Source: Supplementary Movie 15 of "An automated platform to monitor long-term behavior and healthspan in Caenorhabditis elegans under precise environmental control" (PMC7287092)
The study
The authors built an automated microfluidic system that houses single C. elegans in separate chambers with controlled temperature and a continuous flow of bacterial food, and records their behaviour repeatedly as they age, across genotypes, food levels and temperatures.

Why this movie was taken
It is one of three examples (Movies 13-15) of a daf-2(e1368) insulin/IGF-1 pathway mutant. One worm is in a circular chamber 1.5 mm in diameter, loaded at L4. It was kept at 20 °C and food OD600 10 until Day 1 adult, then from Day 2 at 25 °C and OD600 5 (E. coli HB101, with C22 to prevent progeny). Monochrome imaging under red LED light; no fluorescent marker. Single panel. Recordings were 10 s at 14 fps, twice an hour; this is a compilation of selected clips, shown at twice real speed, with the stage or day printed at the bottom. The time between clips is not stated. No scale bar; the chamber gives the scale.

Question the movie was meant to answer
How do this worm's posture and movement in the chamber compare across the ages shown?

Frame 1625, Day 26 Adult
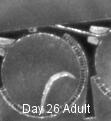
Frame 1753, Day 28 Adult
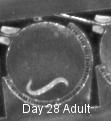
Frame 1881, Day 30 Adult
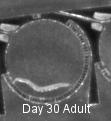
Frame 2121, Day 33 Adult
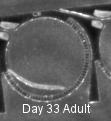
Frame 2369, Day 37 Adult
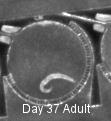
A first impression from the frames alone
A worm lying in the same slack bow as the presumed corpse can erupt into whole-body bending. Early in the Day 32 clip (frame 2030) the worm lies motionless in a shallow bow along the slots, close to the shape it keeps on Days 45–56. Within that clip it then forms changing opposing bends, and Day 31 also goes from straight and still to whole-body bending. It is back in a similar bow on Day 33. The limp-looking posture is therefore a reversible state in this animal. The slack bow may be low-tone quiescence in which flow sets the shape, with motor ability kept in reserve. This makes posture or a single still clip a poor marker of death and could bias automated healthspan scores. The mechanism is inferred.

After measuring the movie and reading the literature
An old still worm can start bending again
In one clip, an old, long-lived mutant worm lying almost still in a shallow curve, roughly like the one it holds after it apparently dies, began bending its whole body; what set it off is unknown, and pauses like this are already known in worms kept in fluid chambers.

The movie follows one long-lived daf-2(e1368) worm as it ages in a round chamber with steady food flow. The claim is that it can lie in the slack bow of the presumed corpse and then erupt into bending.

What could not be tested comes first: which clips follow a flow pulse, how long the stillness lasted, and muscle tone, arousal or neural state. So the cause is open.

The core event is real but rare: 1 of 54 main-movie clips. On Day 32 the worm keeps a shallow bow for six kept frames, then makes opposing bends. Strongly changed pixels go from 0-1 to 70 per thousand in one step, with no camera shift or brightness break. On Day 33 it lies in a similar still bow, and the clip starting at frame 2377 has movement again, so the bow does not mean death.

Three corrections. On Day 32 the worm was not motionless: it drifted away from the slots before bending, though Days 33 and 34 show drift or change without a burst, so this is no predictor. On Day 31 the worm was sliding, not still. The match to the late posture is moderate: bow depth and extent are similar, outline overlap is 0.43-0.63.

Elsewhere the exact event was not found. A loose score picked 8 of 132 clips in four other movies; 7 of those, viewed at sampled frames, show only small changes. Movie 14, also daf-2, does hold a similar bow between Days 30 and 42 and moves strongly in later clips. That makes the bow compatible with life in two daf-2 worms; I claim no wider group.

My explanation is intermittent inactivity. A strong rival is the hourly flow pulse: bending starts at a similar point in the Day 31 and 32 clips, and slot-area change rose at onset on Day 31 but not on Day 32. The test is inconclusive. Sleep and motor reserve remain untested.

The paper reports sporadic low activity until death and plots it for daf-2. It scores death after two days without movement, so one still clip does not set its lifespans. Reversible quiescence in microfluidic chambers, a relaxed posture held by flow in sleeping young adults, and trouble telling old still worms from dead ones are published. What remains is a single new case. Pulse-labelled full recordings would settle the trigger.

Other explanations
1. Evoked by the hourly flow pulse: 275 µL/min for 5 s against 15 µL/min steady; some analysed videos follow a pulse and the movie clips are not labelled. For: similar onset position, 30-36 frames in, on Days 31 and 32; the lift away from the slots on Day 32; on Day 31 the slot-area change rose at onset from 1.72 to 2.21 and bright debris from 2.10 to 2.93, the clip's highest slot value. Against: on Day 32 the slot change did not rise (2.13 to 1.88; fluid 1.74 to 1.88); on Day 33 bright debris reached 2.98 with no burst; the bending worm may itself affect the slot area on Day 31. The debris clips gave no clear positive control, so a surge is not excluded. Movie 14 onsets at 0.45-0.73 of the clip are biased by requiring a still first 40%. About 40% that flow contributed; compatible with the main account.

2. Stage movement or the light coming on (LED on only for viewing or recording). Not testable here. About 15%.

3. Two recordings joined under one label. No shift or brightness break, no cut-sized change. About 5%.

4. Regulated sleep with motor reserve, the reader's proposal. Untested. About 20%, a sub-case of the main account.

5. Slow movement throughout, no real stillness. True on Day 31, partly true on Day 32. As the reader's own refutation condition, partly met.

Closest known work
PMC7939084, opened at passages, nearest: young wild-type adults sleep in flow devices with a relaxed body passively held against one or two posts by flow, for about 20 s to minutes, and arouse on flow change. Same: reversible slack posture under flow. Differs: young wild type, post array, sleep was tested.

PMC6834590, opened at passages: adults in microfluidic chambers switch between activity and brief reversible quiescence; gentle flow gave more sleep. Differs: sleep posture is more curved; arousal and neurons tested.

PMC7660079, opened at passages: worms barely move in their last days while alive, so movement-based death criteria need long observation or a stimulus. Differs: plates, wild type.

What is left as new: one old daf-2 worm doing this from a bow along the outlet slots. 

Not opened, search openings only: PMC2834598, episodic swimming and quiescence; PMC4656132 and PMC4875951, daf-2 movement; PMC9524676, vigorous movement cessation.

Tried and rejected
Splice: no break in registration or brightness, no cut-sized change. The background test in a check failed its own control and its script ended in an error; not used.

Mid-clip onset as proof of a pulse: selection biased; mean timing profiles were lost when the printout was cut off.

Flow surge from debris: no rise on Day 32, a rise on Day 31, weak controls; inconclusive.

Pre-burst drift as a predictor of bending: rejected, Days 33 and 34 show change without a burst.

Bias from one still clip: rejected for this paper's lifespans, which need two days without movement; effects on its healthspan scores were not tested.

Movie 13 scores may be affected by large clumps.

